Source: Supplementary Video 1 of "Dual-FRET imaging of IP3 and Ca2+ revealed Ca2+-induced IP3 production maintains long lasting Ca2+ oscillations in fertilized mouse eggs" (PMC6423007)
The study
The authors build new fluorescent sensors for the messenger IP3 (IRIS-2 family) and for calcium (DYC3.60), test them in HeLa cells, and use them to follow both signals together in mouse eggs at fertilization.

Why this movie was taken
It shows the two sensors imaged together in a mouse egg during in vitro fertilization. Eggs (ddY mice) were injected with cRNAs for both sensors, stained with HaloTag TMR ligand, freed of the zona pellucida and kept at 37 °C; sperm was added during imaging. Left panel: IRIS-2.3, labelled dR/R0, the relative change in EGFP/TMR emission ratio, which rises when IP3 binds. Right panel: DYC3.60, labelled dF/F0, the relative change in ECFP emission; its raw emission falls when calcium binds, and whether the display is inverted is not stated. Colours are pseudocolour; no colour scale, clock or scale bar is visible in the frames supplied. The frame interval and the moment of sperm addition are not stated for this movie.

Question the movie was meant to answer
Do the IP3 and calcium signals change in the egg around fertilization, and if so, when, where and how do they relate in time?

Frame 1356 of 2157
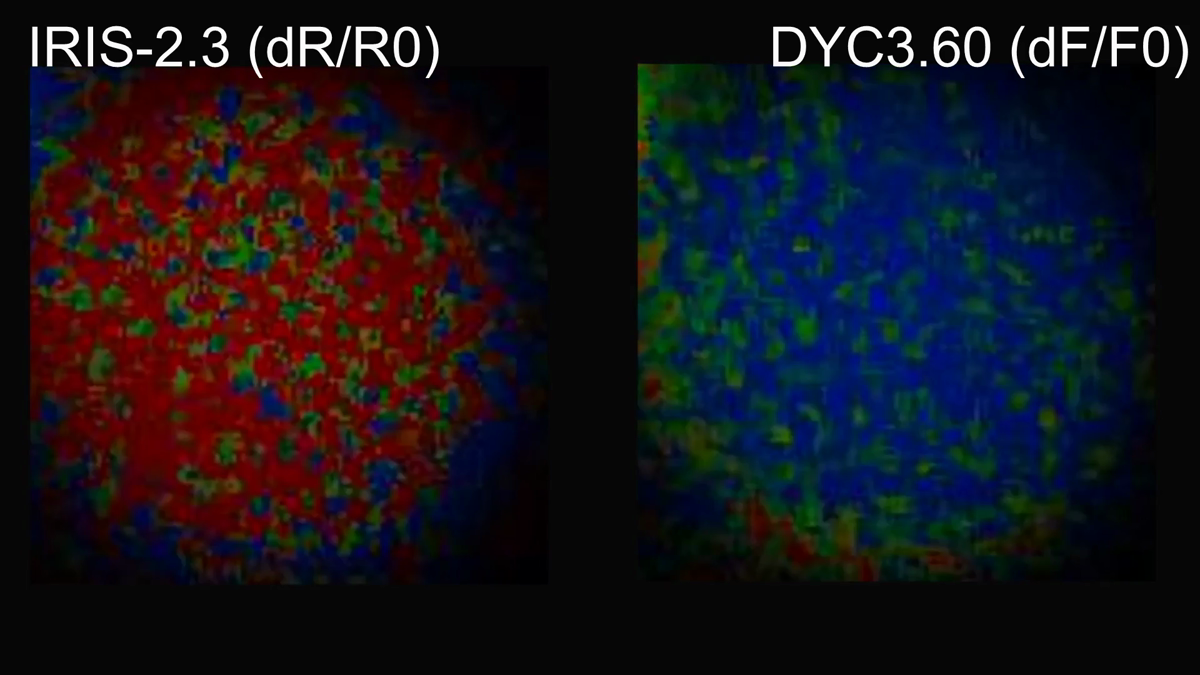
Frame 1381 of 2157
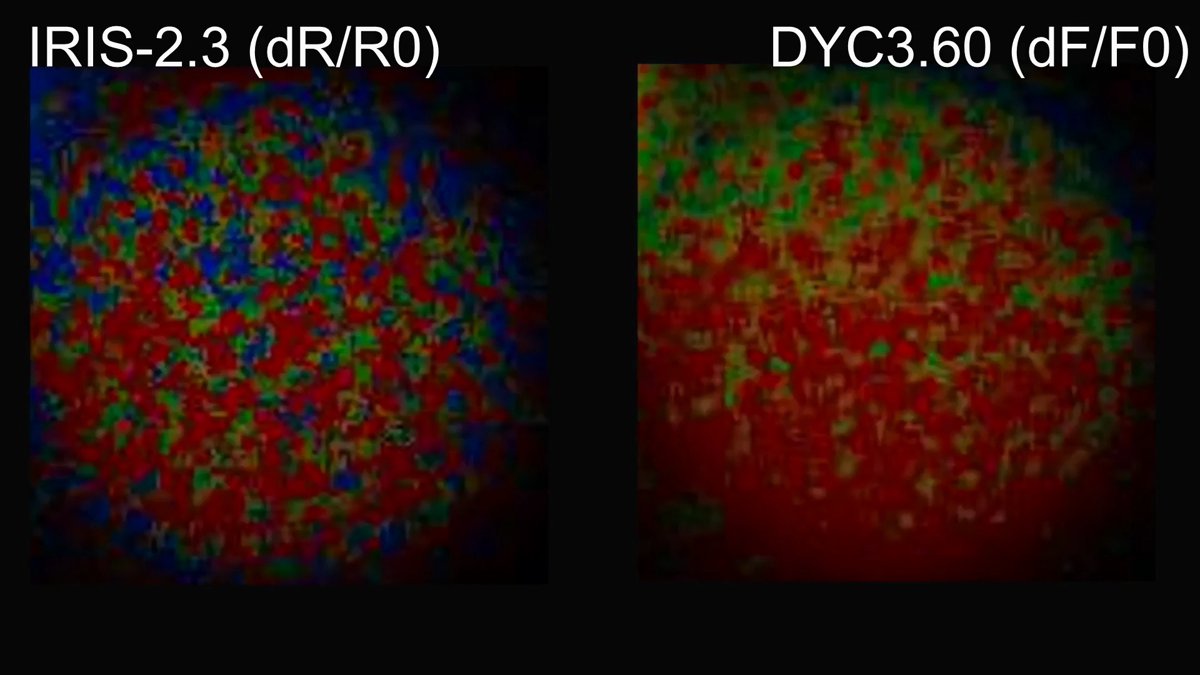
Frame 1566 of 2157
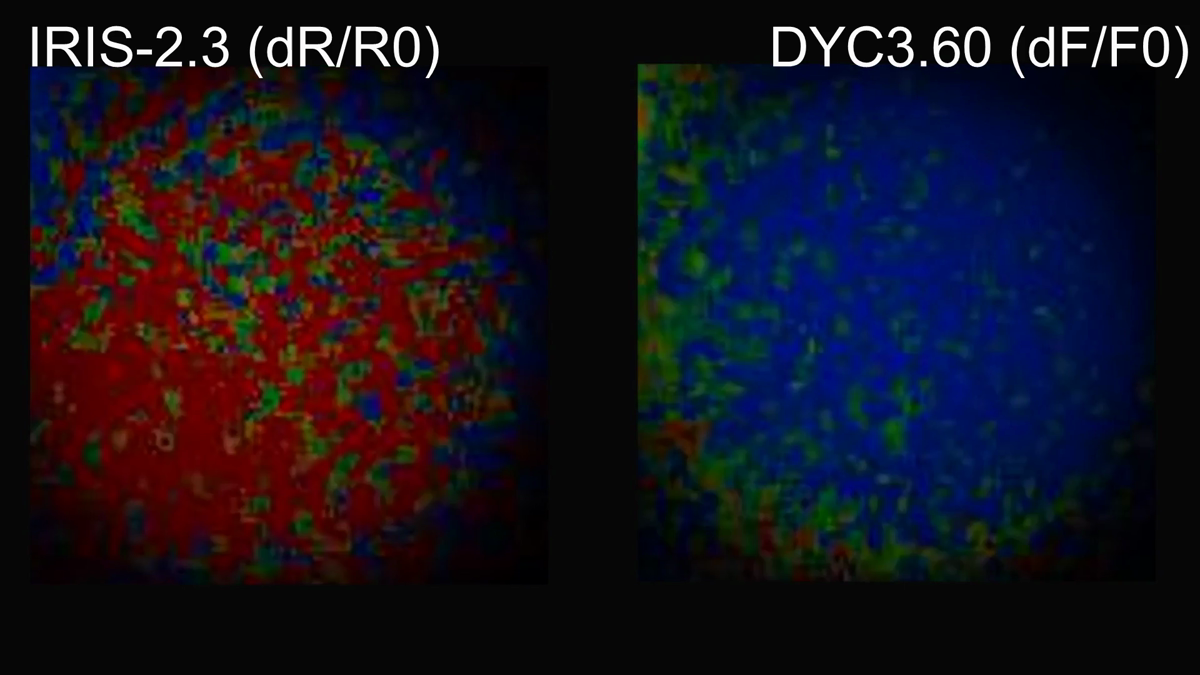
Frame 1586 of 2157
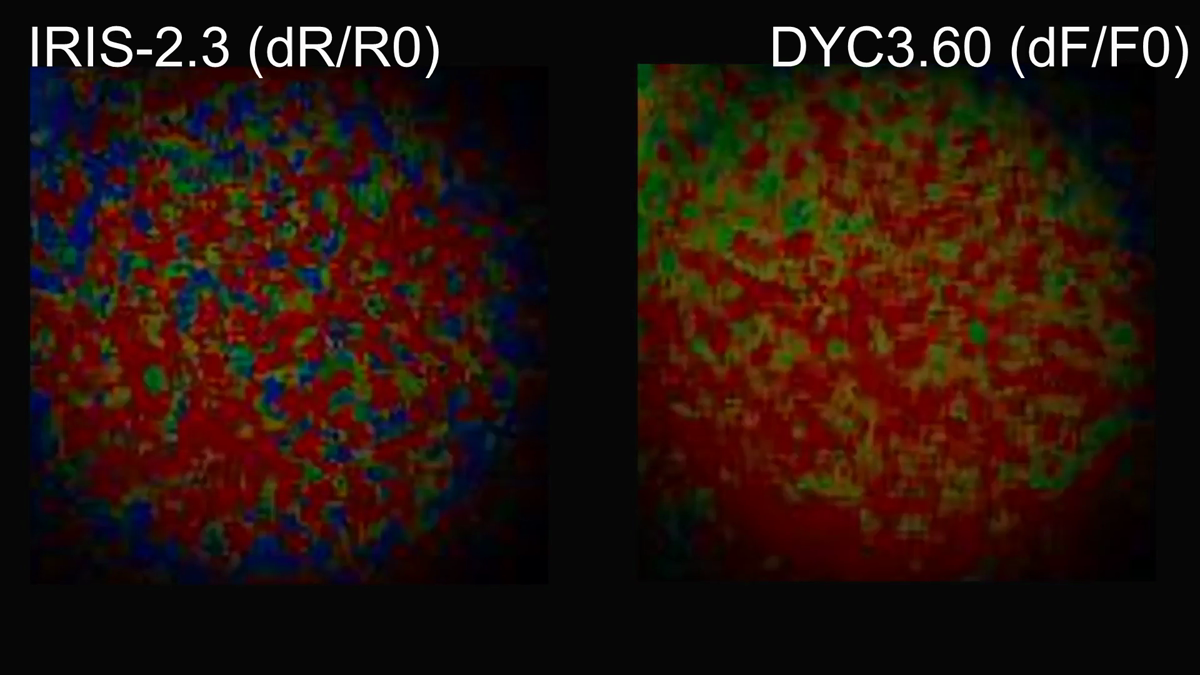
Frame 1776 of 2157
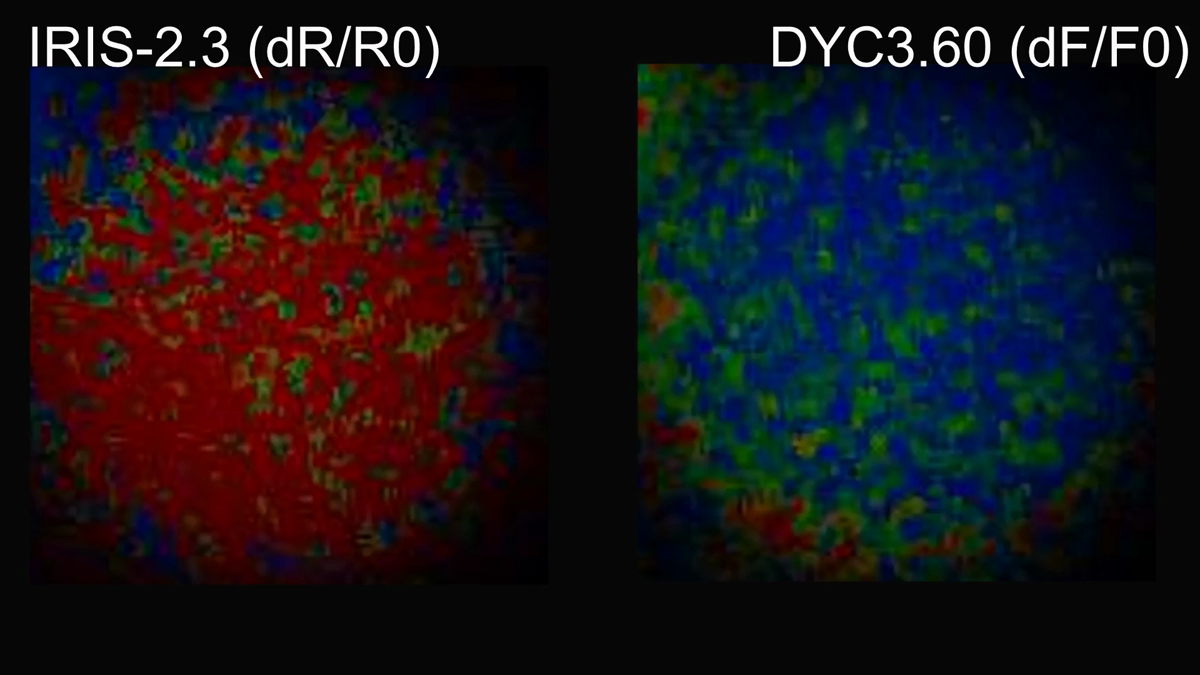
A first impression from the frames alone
In late cycles IP3 rises across the egg just before calcium fills it, although earlier spikes show no lead. Seen in the denser sampling recorded in the notes: IRIS-2.3 rises one sample before full DYC3.60 displacement at 1345 and 1765. It is already raised egg-wide when the calcium front is only partway across at 1977. In the fourth spike IRIS-2.3 is unchanged while the front is at the rim, and the fifth shows no lead. Inference: the order may change as the egg ages, from calcium first to joint ignition, with IP3 made throughout the cytoplasm just before release. A fixed gap between reading the two sensors would add the same offset every cycle. It could still look like a lead only late, because larger IP3 pulses are easier to detect and sampling phase varies. The lead is no longer than one sample.

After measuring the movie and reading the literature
Late IP3 pulses appear one frame before calcium
In the last four of nine calcium spikes of one fertilized mouse egg the IP3 display jumps one 6-second sample before calcium fills the egg, a late change of order the paper already reports with another calcium dye, but the two sensors were read one after the other, so this movie cannot show which truly came first.

The timing that would settle the cause cannot be tested here: the paper gives neither the order nor the delay with which the two sensors were read. What follows concerns one egg.

The egg fires nine calcium spikes while IP3 climbs and begins to pulse. Acquisitions are about 6 s apart once repeated frames are removed. In the sample before calcium fills the egg, the IP3 display is up by 0.26, 0.17, 0.24 and 0.23 in spikes 6 to 9, and flat in spikes 2 to 5; none of 158 quiet samples reached 0.15. The first reader missed spike 7, which is also the weakest, falling to z 1.7 with another index. In spike 9 calcium has already begun on one side, and IP3 is raised equally on both sides of the front. Pulses in spikes 2 to 4 are too weak to time, so spike 5 is the only clear early case without a lead.

I favour a read-out delay, at about 60%. The Methods say the sensors were excited in sequence through different optics, and later waves cross a mouse egg in about one second. A wave passing between the calcium and IP3 readings would be drawn as an IP3 lead of one sample. The lead is never longer, the step is about 86% complete when first seen, and the spike 5 pulse fits the late ones when moved by exactly one sample. 

Evidence against this is real. Four late spikes of four require a long delay or luck. At frame 869 calcium had reached the rim while IP3 was unchanged, although that shortfall is only about 1.7 SD. A true late lead would also shift the pulse by a sample. I give it 25-30%. A slip between panels, or an optical change at onset, is less likely but not excluded; the calcium sensor brightens before or ahead of calcium in spikes 4, 7 and 9. The 4/4 against 0/4 split (p = 1/70) was chosen after the fact.

The paper already reports the switch. With Indo-5F, early transients show no acceleration of IP3, while in later ones its onset precedes calcium and its peak rate follows (Fig. 4). Fig. 5c,d shows what appears to be this egg and marks only delayed IP3 peaks. A review explains the later IP3 oscillations by the sperm enzyme spreading through the egg. What remains unreported is one frame with IP3 raised ahead of a calcium front, the part most exposed to the read-out delay. The pattern is real, known in substance, and undecided in cause.

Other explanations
1. Real late IP3 lead or joint ignition throughout the cytoplasm, about 25-30%. For: 4/4 late spikes; absent in spike 5 although its step is similar (+0.21); unchanged IRIS at 869; same early/late switch in the paper with Indo-5F (Fig. 4). Against: the Methods say those sensors were also read in sequence; the IP3 rate peaks after calcium; a small calcium ramp already precedes several spikes (k=-1 z 2.3-3.9 in spikes 6 and 8), so calcium was not at rest; only one front frame (1977) bears on the spatial claim. 
2. Detectability only: explains spikes 2-4, not spike 5. Can add to either account. 
3. Display smoothing: rejected; noise is uncorrelated between acquisitions (r -0.02 to -0.04). 
4. Panel slip by one sample between spikes 5 and 6, about 5%: not excluded, because the whole pulse of spike 5 is shifted by one. A constant misalignment cannot by itself explain the late-only pattern. 
5. Optical or fluorescence artefact at onset, about 5%: cyan quenching leaking into EGFP should lower the ratio (inference), but DYC reddens before or ahead of calcium in spikes 4, 7 and 9 (z 3.9, 6.2, 2.6), so a global optical change is not excluded. Spike 7 is most affected. No binding-dead IRIS-2.3 control in eggs was found in the figures viewed.

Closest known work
PMC6423007 (source, opened): nearest. Same early/late switch in onset order; differs in using Indo-5F, transients 10-15, whole-egg averages, no spatial comparison. PMC10741559 (opened, passages): review that cites this study for a small monotonic IP3 rise at first, then distinct IP3 oscillations after about 20 min, explained by PLCzeta spreading through the egg, with fast waves driven by calcium-induced IP3 formation from dispersed PIP2; same mechanism and time shift, no onset-order test in the passages read. PMC5891639 (opened, passages): uncaging and model for the same positive feedback, waves about 1 s, pacemaker calcium rise; no IP3 imaging in the passages read. PMC5310762 (abstract opening only): HSY cells, calcium peaks precede IP3 peaks. Left as new: only the single frame (1977) with IRIS raised ahead of the front, which the reading delay could explain.

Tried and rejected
Repeated frames (40 removed; 1981 repeats 1977, 1557 repeats 1553). Display smoothing (noise uncorrelated). Random excursions (0 of 158 quiet samples reached 0.15). Detectability alone (spike 5). Other indices and mask sizes: lead kept in spikes 6, 8, 9, weaker in 7. Centroid motion as a shared clock: too noisy or colour-dependent to fix the channel offset, so channel order stays unknown. Calcium peak time: right panel probably clipped at peaks, not compared. Only every fourth movie frame was available, but each acquisition lasts about 4.3 frames, so the sampling covers essentially all acquisitions (inference).

